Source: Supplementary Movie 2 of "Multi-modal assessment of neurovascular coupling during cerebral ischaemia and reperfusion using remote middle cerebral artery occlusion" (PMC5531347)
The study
The authors use a remote middle cerebral artery occlusion (MCAO) model in anaesthetised, ventilated male Wistar rats. A long filament is moved through a guide cannula in the right common carotid artery while the head stays in a stereotaxic frame, so the brain can be recorded without moving the animal. Advancing the filament occludes the artery; retracting it ends the occlusion. The common carotid artery stays ligated throughout.

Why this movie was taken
It documents the filament retraction step after remote MCAO. It shows a craniotomy (nominally 4 mm × 4 mm) over the right somatosensory cortex, the side of the occlusion, recorded by Laser Speckle Contrast Imaging, which maps surface cerebral blood flow. Single greyscale panel; brighter presumably means higher flow, but no intensity scale is given. Axis numbers are unlabelled, probably pixels; no scale bar. The printed clock runs from frame 150 (150 s) to frame 300 (300 s), about 1 s per frame.

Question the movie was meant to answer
Does blood flow at the cortical surface change around filament retraction and, if so, when, where and how?

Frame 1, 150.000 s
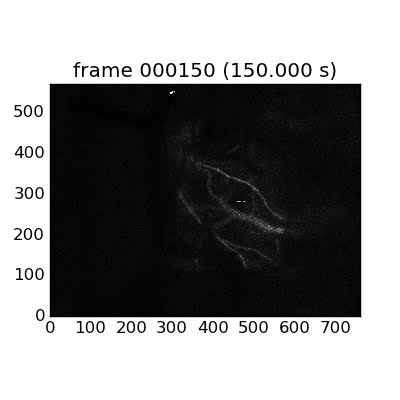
The pial circulation of the rat somatosensory cortex is in view: arteries on the brain surface feed penetrating arterioles and a capillary bed below, and veins return the blood to the surface. The contrast comes from moving red cells, which blur the laser speckle, so brightness follows flow in the superficial tissue but gives no absolute value. This territory is normally supplied by the middle cerebral artery, with leptomeningeal anastomoses from neighbouring arterial territories as a backup. With the right common carotid tied off, blood must reach the region through the circle of Willis and these collaterals, and the filament can block the middle cerebral artery itself. Retracting it tests whether reopening that route restores perfusion.

At 150 s, only a few surface vessels carry enough flow to stand out, while the parenchyma between them is almost as dark as the surroundings. The narrow, even-calibred vessel is probably an artery, and the broader one, which widens as branches join it, is probably a vein. The study's occlusion movie shows the same vessels before and after the filament is advanced: tissue and vein dim sharply, and the outer stretch of this artery then comes to stand out. The pattern here matches that occluded state, so the cortex is ischaemic and the artery's outer stretch is probably being fed by collaterals.

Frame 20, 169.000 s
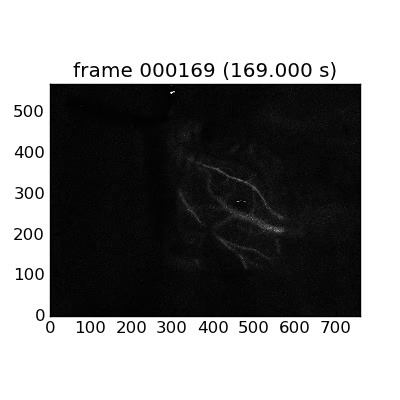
The cortical circulation holds in its low-flow state, with no sign of reperfusion up to 169 s. The same few surface vessels carry flow along the same courses, and the parenchyma between them stays dark; their slight flicker is no larger than the second-to-second noise.

A steady trickle over about 20 s suggests that inflow and drainage are balanced, probably because collateral pressure and the resistance of downstream vessels are both stable. Nor does any flow change spread across the tissue, as a spreading depolarisation might cause in ischaemic cortex, although one could pass unseen in parenchyma this dark. The simplest reading is that the filament still blocks the middle cerebral artery, but retraction without immediate recovery of flow would look the same. Either way, this interval provides a stable baseline for judging a later rise.

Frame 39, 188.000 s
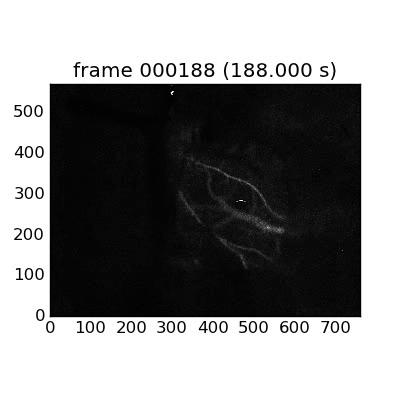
The cortex remains in its low-flow state through 188 s, with no convincing reperfusion: the probable artery is no brighter than before and the parenchyma stays dark. The broad probable vein and its upstream tributaries look slightly clearer at 188 s than at 169 s, but they also vary in the frames between, so this cannot be counted as a real rise in drainage.

If middle cerebral artery inflow had returned strongly, the surface arteries and then the tissue they feed should brighten within seconds, and neither does. The stable baseline therefore now spans almost 40 s. Collateral supply probably still sets the flow, with ischaemic arterioles perhaps already near maximal dilation, as known from other work, leaving little reserve to raise flow without more inlet pressure. The frames show neither vessel tone nor the filament, so they cannot tell whether retraction has begun.

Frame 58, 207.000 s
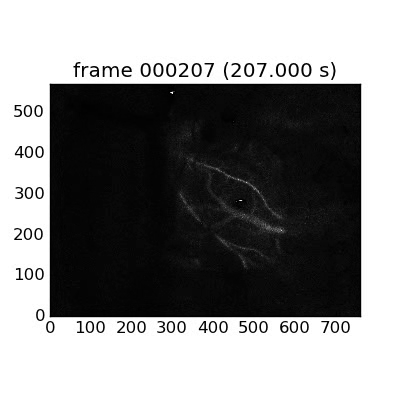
The cortex still receives only its low, residual flow at 207 s, and reperfusion has not visibly begun. The probable artery carries flow along the same course at about the same level, and the parenchyma it should feed stays dark. The broad probable vein and its tributaries look no clearer than at 188 s, if anything slightly fainter, which supports treating their earlier apparent gain as flicker.

The low-flow state has now lasted almost a minute without a clear drift either way. The collateral route is therefore neither visibly failing nor recruiting more flow on this timescale, and the residual supply is probably set by a fixed upstream obstruction. A filament still in place remains the likeliest cause; if it has already been withdrawn, too little extra flow is reaching these surface vessels to be detected.

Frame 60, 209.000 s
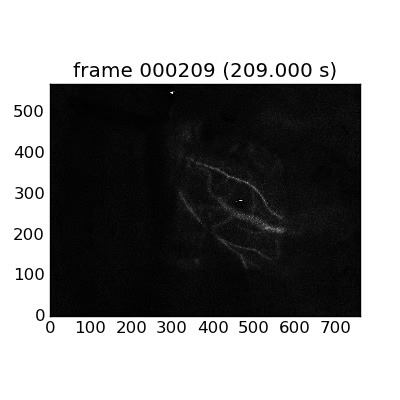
The cortex is still in its low-flow state at 209 s, without clear reperfusion: the probable artery and the broad probable vein are no brighter than two seconds earlier, and the parenchyma between them stays dark.

The one hint of change is in the smallest vessels. A short side branch of the probable artery, the fine vessel running between it and the probable vein, and small tributaries of the vein are slightly easier to trace at 209 s. Some were already faintly visible at 207 and 208 s, so they have not newly opened. If inlet pressure were starting to rise, red cells could speed up in such branches, but the parent artery should then brighten too, and it does not. A slightly sharper or less noisy image is at least as likely. Only persistence of these branches, joined by brightening of the artery and tissue, would make this the start of reperfusion.

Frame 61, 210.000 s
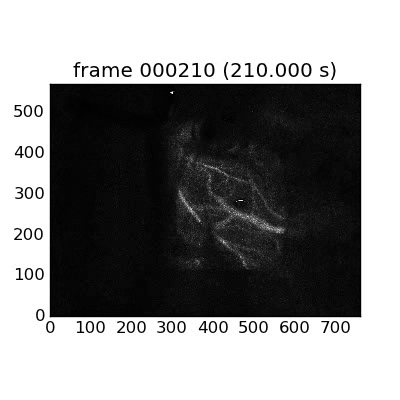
The low-flow state breaks within one second: red cells now move faster through much of the exposed cortex, probably the first sign of reperfusion. The signal averaged over the window nearly doubles, the broad probable vein gains about 70% and the vessel at the window's edge about 2.5-fold, and the parenchyma rises from near-black to a grainy glow.

The probable artery splits into two behaviours. Its near stretch brightens with the tissue, but from the bend outward it loses about half of its contrast with the tissue beside it, and the finer branch of the lower fork fades too. In rats, surface branches of the middle cerebral artery are filled backwards through anastomoses once their trunk is blocked (PMC7067739). If that was happening here, returning forward flow would now meet the collateral stream in the outer stretch and slow it. This is a guess, since the frames do not show flow direction.

Movement during filament withdrawal could also blur speckle and mimic flow, but the vessels do not shift, the surrounding bone barely changes and the fading is selective. Persistence will decide.

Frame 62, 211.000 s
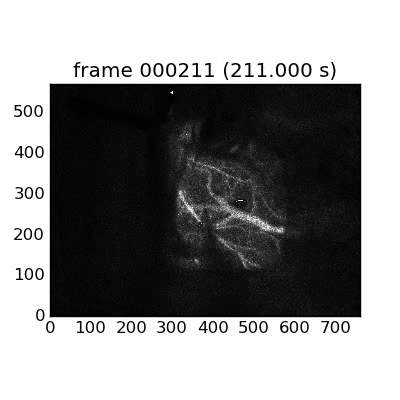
Reperfusion surges: flow strengthens for a second step, bringing the window's average signal to about 2.6 times its level before 210 s. That makes movement during filament withdrawal a poorer explanation, especially as fine vessels are now better defined. The edge vessel rises to about four times its earlier signal, the broad probable vein and its tributaries brighten strongly, and the parenchyma follows. The vein can respond this quickly because pressure passes through a blood-filled capillary bed almost at once, so faster outflow need not wait for newly arrived blood to cross it.

The probable artery's near stretch also gains, although the brighter tissue around it makes it stand out less. Its outer stretch sinks further toward the tissue level, while the fine vessel descending from the bend to the vein becomes clearer. If the outer stretch was a collateral route, reopening the middle cerebral artery would reduce the pressure difference driving it, and opposing streams could nearly stall there; flow direction remains unseen. The finer lower-fork branch that faded at 210 s is visible again.

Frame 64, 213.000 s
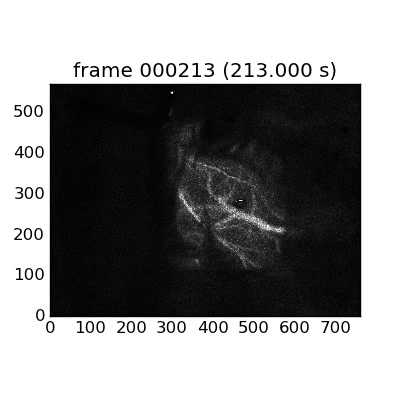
The surge of returning flow has crested and begins to ease. The window's signal peaked at 211 to 212 s; by 213 s the edge vessel has lost about a fifth of its peak and the parenchyma is slightly dimmer, while the broad probable vein is still close to its maximum. A crest like this suits a sudden pressure rise reaching arterioles still dilated from ischaemia: resistance is low at first, so flow overshoots before tone can adjust. Four consecutive frames of raised flow also make brief movement during filament withdrawal unlikely and favour at least partial reopening of the middle cerebral artery.

The probable artery's near stretch stays a bright, continuous line up to the bend, but beyond it the outer stretch is faint. The fine vessels running from beside the artery to the probable vein are easier to follow, so small surface branches share in the gain. A dim outer stretch beside perfused neighbours fits forward flow cancelling the earlier collateral stream, though direction is not visible.

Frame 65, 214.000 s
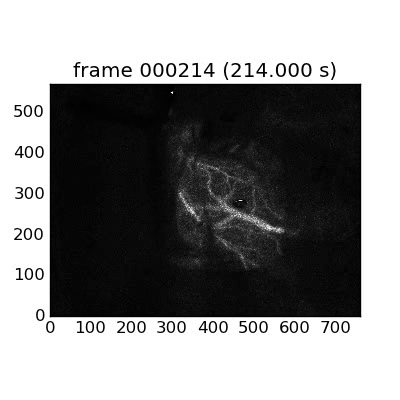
The reperfused cortex is now losing part of its surge: about 30% of the gain at the 211 s peak has gone by 214 s, in the broad probable vein, the edge vessel and the parenchyma together. Flow is still about twice its level before 210 s, so the inlet remains open. A shared decline across inflow, tissue and drainage suggests resistance rising again, probably as dilated arterioles tighten against the restored pressure. A passing change in systemic pressure or in filament position could look the same.

The probable artery's near stretch remains clear, while its outer stretch keeps only a faint line near its far end. Two fine vessels lead from beside the artery to the probable vein, one from the bend and one short of it, and they have brightened in step with the vein. Direct arteriovenous links are not expected between normal pial vessels, so these are probably small venous tributaries that start beside the artery or cross it.

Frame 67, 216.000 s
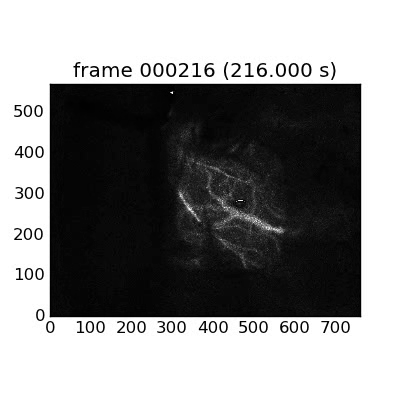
The early flow surge keeps subsiding while the cortex stays reperfused: by 216 s about 40% of the peak gain has gone, and the broad probable vein, edge vessel and parenchyma have all come down together. Fine branches flicker from second to second against this falling background, so small opposite changes between neighbours need not mean that flow is being diverted from one to the other.

The lasting local change is in the probable artery. Its near stretch remains a thin, continuous line to the bend, where the fine vessel descending to the vein continues the visible path, but most of the outer stretch has sunk to the level of the tissue around it, leaving only a trace toward its far end. If that stretch had been carrying collateral blood backwards, the reopened middle cerebral artery would remove the pressure difference that drove it. Constriction of the segment is the other possibility, as neither direction nor diameter can be read here.

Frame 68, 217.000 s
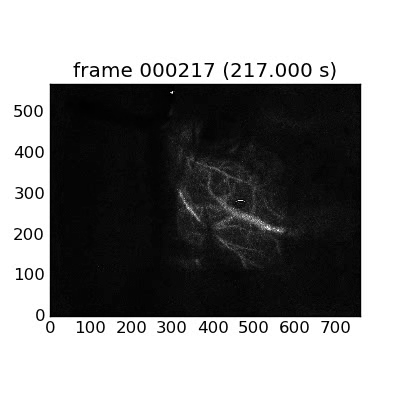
The reperfused state persists for an eighth second, but just over half of the peak gain has now gone. The parenchyma has lost more of its gain than the broad probable vein, so surface vessels stand out better against it and thin branches are easier to follow. Arterioles regaining tone would lower tissue flow in this way, and the vein falls too, as drainage should when inflow eases. Settling tissue could sharpen fine vessels as well, but the cortex does not shift and the surrounding bone hardly changes, so motion is unlikely to account for the rise and fall as a whole.

The probable artery is continuous to its bend, and the outer stretch beyond remains almost lost. The fine vessel descending from the bend to the vein and thin branches near the lower fork are traceable; their clarity partly reflects darker tissue around them, so they need not be newly recruited.

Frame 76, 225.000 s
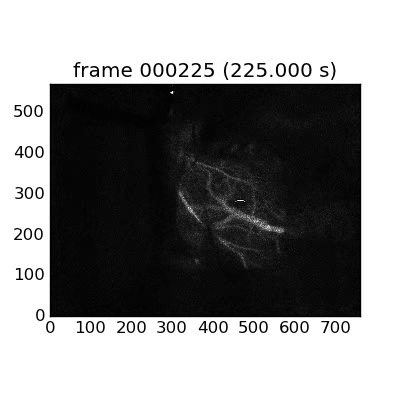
The reperfused cortex is approaching a steady state: flow still eases slightly through 225 s but far more slowly than before, and the window's signal is about 1.6 times its level before 210 s. Flow therefore overshot and then fell back with a time constant of roughly 5 s. The abrupt rise suits a mechanical drop in upstream resistance, probably filament withdrawal, and the slower decline suits dilated arterioles tightening once pressure returned. In other work, early hyperaemia after filament retraction is put down to vessels left relaxed by lactate and other mediators (PMC4426745), but that account covers longer periods than these seconds.

The probable artery runs continuously to its bend, and the fine vessel descending to the vein carries flow, while the outer stretch stays at the tissue level. Its loss has outlasted the surge, so it belongs to the new flow pattern rather than to the first seconds of adjustment.

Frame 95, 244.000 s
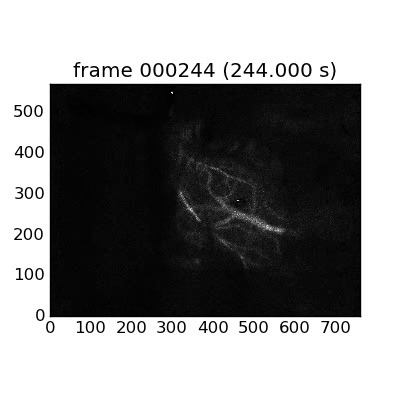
The reperfused cortex has settled on a plateau by 244 s, about 34 s after flow rose, at roughly 1.5 times the ischaemic level. The broad probable vein still drains strongly along its length. After the early surge died away, the remaining gain is held, so a balance has probably been reached between the reopened inlet, the tied carotid and whatever arteriolar tone has returned. There is no second surge, and no fall toward the ischaemic level, as marked early no-reflow would produce. One brief rise of about a tenth in the vein and edge vessel at 231 s faded within about two seconds, and could be a passing pressure change or brain movement.

The probable artery remains visible to its bend and its outer stretch remains lost. The lower fork, edge vessel and parenchyma at 244 s lie within their second-to-second variation, so no physiological decline needs explaining.

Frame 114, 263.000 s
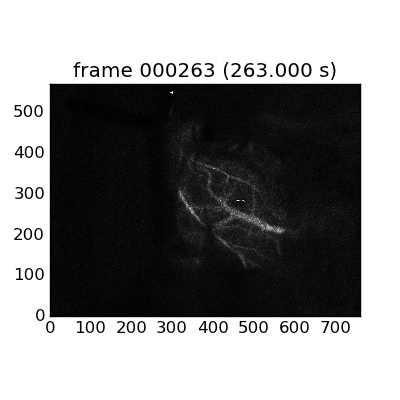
The cortex keeps its reperfused plateau to 263 s, about 53 s after flow rose, with no progressive loss. The broad probable vein still drains strongly, the lower fork is clear and the parenchyma remains faintly lit. Outflow therefore matches the restored inflow, and neither a late hyperaemic surge nor a clear constriction develops. Capillary stalls could still exist, since speckle contrast averages over vessels too small to resolve.

The probable artery is visible to its bend, but its outer stretch is still nearly indistinguishable from tissue. Other work in rats finds that anastomoses between the middle and anterior cerebral arteries show up under speckle imaging during occlusion but not at baseline (PMC4770060), so a dark outer stretch may be its ordinary state at the border between two territories.

The edge vessel can be followed further toward the lower fork and lines up with it. The two are probably one artery, with a dark strip hiding the segment between them.

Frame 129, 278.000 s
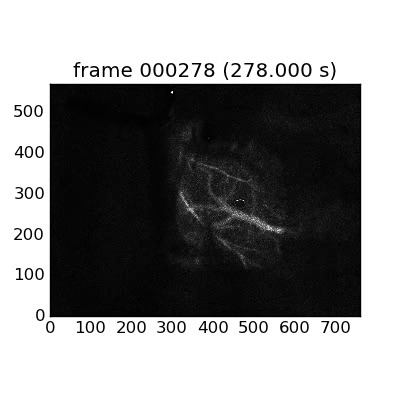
The cortex stays reperfused at 278 s, about 68 s after flow rose, and briefly shows a little more signal than the plateau. Over about two seconds the broad probable vein and edge vessel gain about a tenth, and the fine vessel between the edge vessel and the head of the vein, with the tissue beside it, gains about a fifth to a quarter. The bone changes less, and the probable artery's outer stretch stays lost. A small swing in arterial pressure would raise flow in inflow, tissue and drainage together, as seen here, but brain movement under the window would do much the same, so this is not evidence for recruitment of a tributary.

The fine vessel runs into the head of the vein and passes close to or across the edge vessel, so it is probably a venous tributary. Apart from this transient, inflow and outflow seem matched, probably at a level set by the reopened route and the still-tied carotid.

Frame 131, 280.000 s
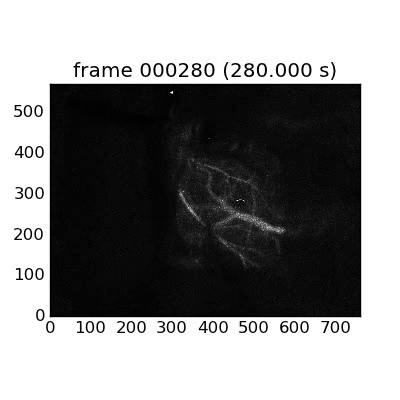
The cortex is back on its reperfused plateau at 280 s, about 70 s after flow rose. The vein, edge vessel and parenchyma have returned to their level before the brief rise at 278 s, so that rise was a transient of a few seconds and left no lasting change in supply. The slight dimming since 278 s is its end, not an early fall in perfusion.

The fine vessel between the edge vessel and the head of the broad vein fades with it but keeps some signal, as a small venous tributary near the limit of detection would. The probable artery is visible to its bend, and its outer stretch remains barely distinguishable from tissue.

A fine path can again be traced on the far side of the vein, roughly in line with the vessel descending from the bend. The two may be a single vessel crossing the vein, or separate tributaries entering it from either side; neither requires a direct arteriovenous link.

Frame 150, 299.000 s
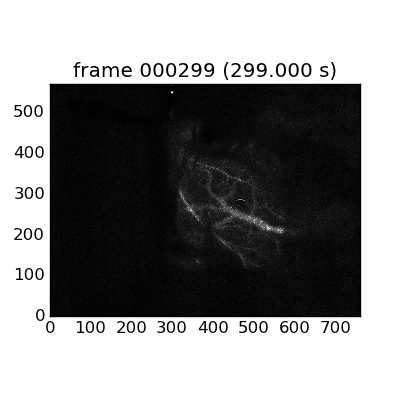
The cortex stays reperfused to 299 s, about 89 s after flow rose, with neither delayed hyperaemia nor a sustained decline. The broad probable vein still drains strongly. The edge vessel is a little weaker than its plateau level, but other fine paths are as clear as before, so this looks like flicker rather than falling perfusion.

The fine vessel between the edge vessel and the head of the vein reappears along the same course, which supports a real tributary whose visibility varies. The probable artery remains traceable to its bend, while its outer stretch is still lost.

Flow stepped up at 210 s, overshot for several seconds and then settled at about 1.5 times the ischaemic level, as a reopened inlet with adjusting arterioles would produce. The surface signal cannot show whether all capillaries refilled.

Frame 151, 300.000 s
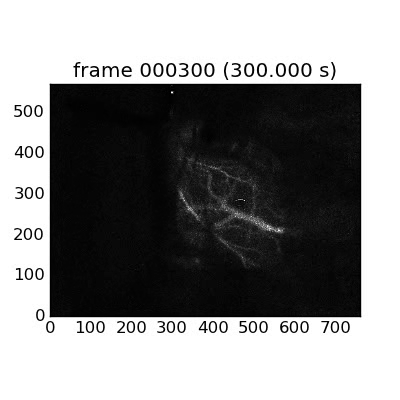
The cortex ends the movie still reperfused, about 90 s after flow rose and at roughly 1.5 times its ischaemic signal. The vein, its tributaries and the near stretch of the probable artery all carry flow, and the small differences from 299 s are flicker.

The rearrangement in the artery is lasting: its outer stretch, the clearest arterial segment during ischaemia, is still lost in the tissue signal. In the study's occlusion movie the same stretch was faint before the filament was advanced and stood out only afterwards. Reperfusion has therefore returned it to its earlier dim state, which fits a segment near the border of two arterial territories that carries collateral blood when one inlet is closed and little when both push against each other. Flow direction would be needed to prove this.

The abrupt gain most likely comes from a reopened middle cerebral artery. The movie does not show whether capillary perfusion or coupling between neurons and vessels is restored.

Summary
Surface arteries feed penetrating arterioles and capillaries, and surface veins drain them; with the carotid tied, inflow depends on the circle of Willis and leptomeningeal collaterals. From 150 to 209 s the cortex stayed in a stable low-flow state: a thin probable artery, a broad probable vein, an edge vessel and a lower fork carried flow through dark parenchyma. At 210 s flow rose abruptly, and by 211 to 212 s the average signal in the window was about 2.6 times its earlier level. It then fell back with a time constant of about 5 s and, from about 240 s, held near 1.5 times the ischaemic level to 300 s. Apart from brief rises at 231 and 278 s, nothing further changed. A sudden drop in upstream resistance, probably from filament withdrawal, explains the rise; re-tightening of dilated arterioles probably explains the fall.

The probable artery split into two. Its near stretch brightened, but its outer stretch, running from the bend toward the vein's far end, faded within seconds and stayed almost lost. In the study's occlusion movie of the same window this stretch was faint before occlusion and stood out after it, so it is probably a collateral route that falls quiet when the middle cerebral artery reopens.

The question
Yes, flow changes, abruptly at 210 s. Frames 209, 210 and 211 show the onset, 211 to 217 the overshoot and its decline, and 244, 263 and 300 the plateau. The lasting gain is about twofold in the edge vessel, about 70% in the broad vein and smaller in most parenchyma, while the outer artery and, less strongly, one limb of the lower fork lose contrast. The supplement's legend places reperfusion at frame 214, but on the printed clock flow is rising at 210 s and already falling by 214 s.

The occlusion movie supplies a pre-occlusion reference. If both movies share a display scale, as their similar bone and occluded levels suggest, the peak reached about 1.2 times the pre-occlusion signal and the plateau about two thirds of it. Recovery would then be partial, but this is a comparison of display brightness, not of absolute flow. Filament movement, flow direction, vessel diameter and upstream pressure are not visible, and vessel identities are inferred.

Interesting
1. The outer artery goes dark just as its neighbours gain flow, reversing what occlusion did to it. In rats, anastomoses between the middle and anterior cerebral arteries appear under speckle imaging during occlusion but not at baseline (PMC4770060), and flow through them is retrograde (PMC7067739). The loss is certain; opposing streams are the likeliest cause, with constriction an alternative. Two-photon line scans of direction, velocity and diameter through withdrawal would separate them.

2. One limb of the lower fork also loses about 40% of its contrast, while the proximal part of the other limb gains. It may be a second collateral branch losing its driving pressure. Confidence is moderate, because it does not vanish and brighter tissue lowers its contrast. Tracing dye arrival from the anterior and middle cerebral arteries would test this.

3. The overshoot lasts only seconds. Early hyperaemia after filament retraction has been attributed to loss of vascular tone (PMC4426745), yet here flow falls back quickly, as if some tone returns. The overshoot is secure; its cause is not, since a transient in arterial pressure or filament position could contribute. Recording arterial pressure and arteriolar diameter during withdrawal, and testing carbon dioxide reactivity on the plateau, would distinguish them.

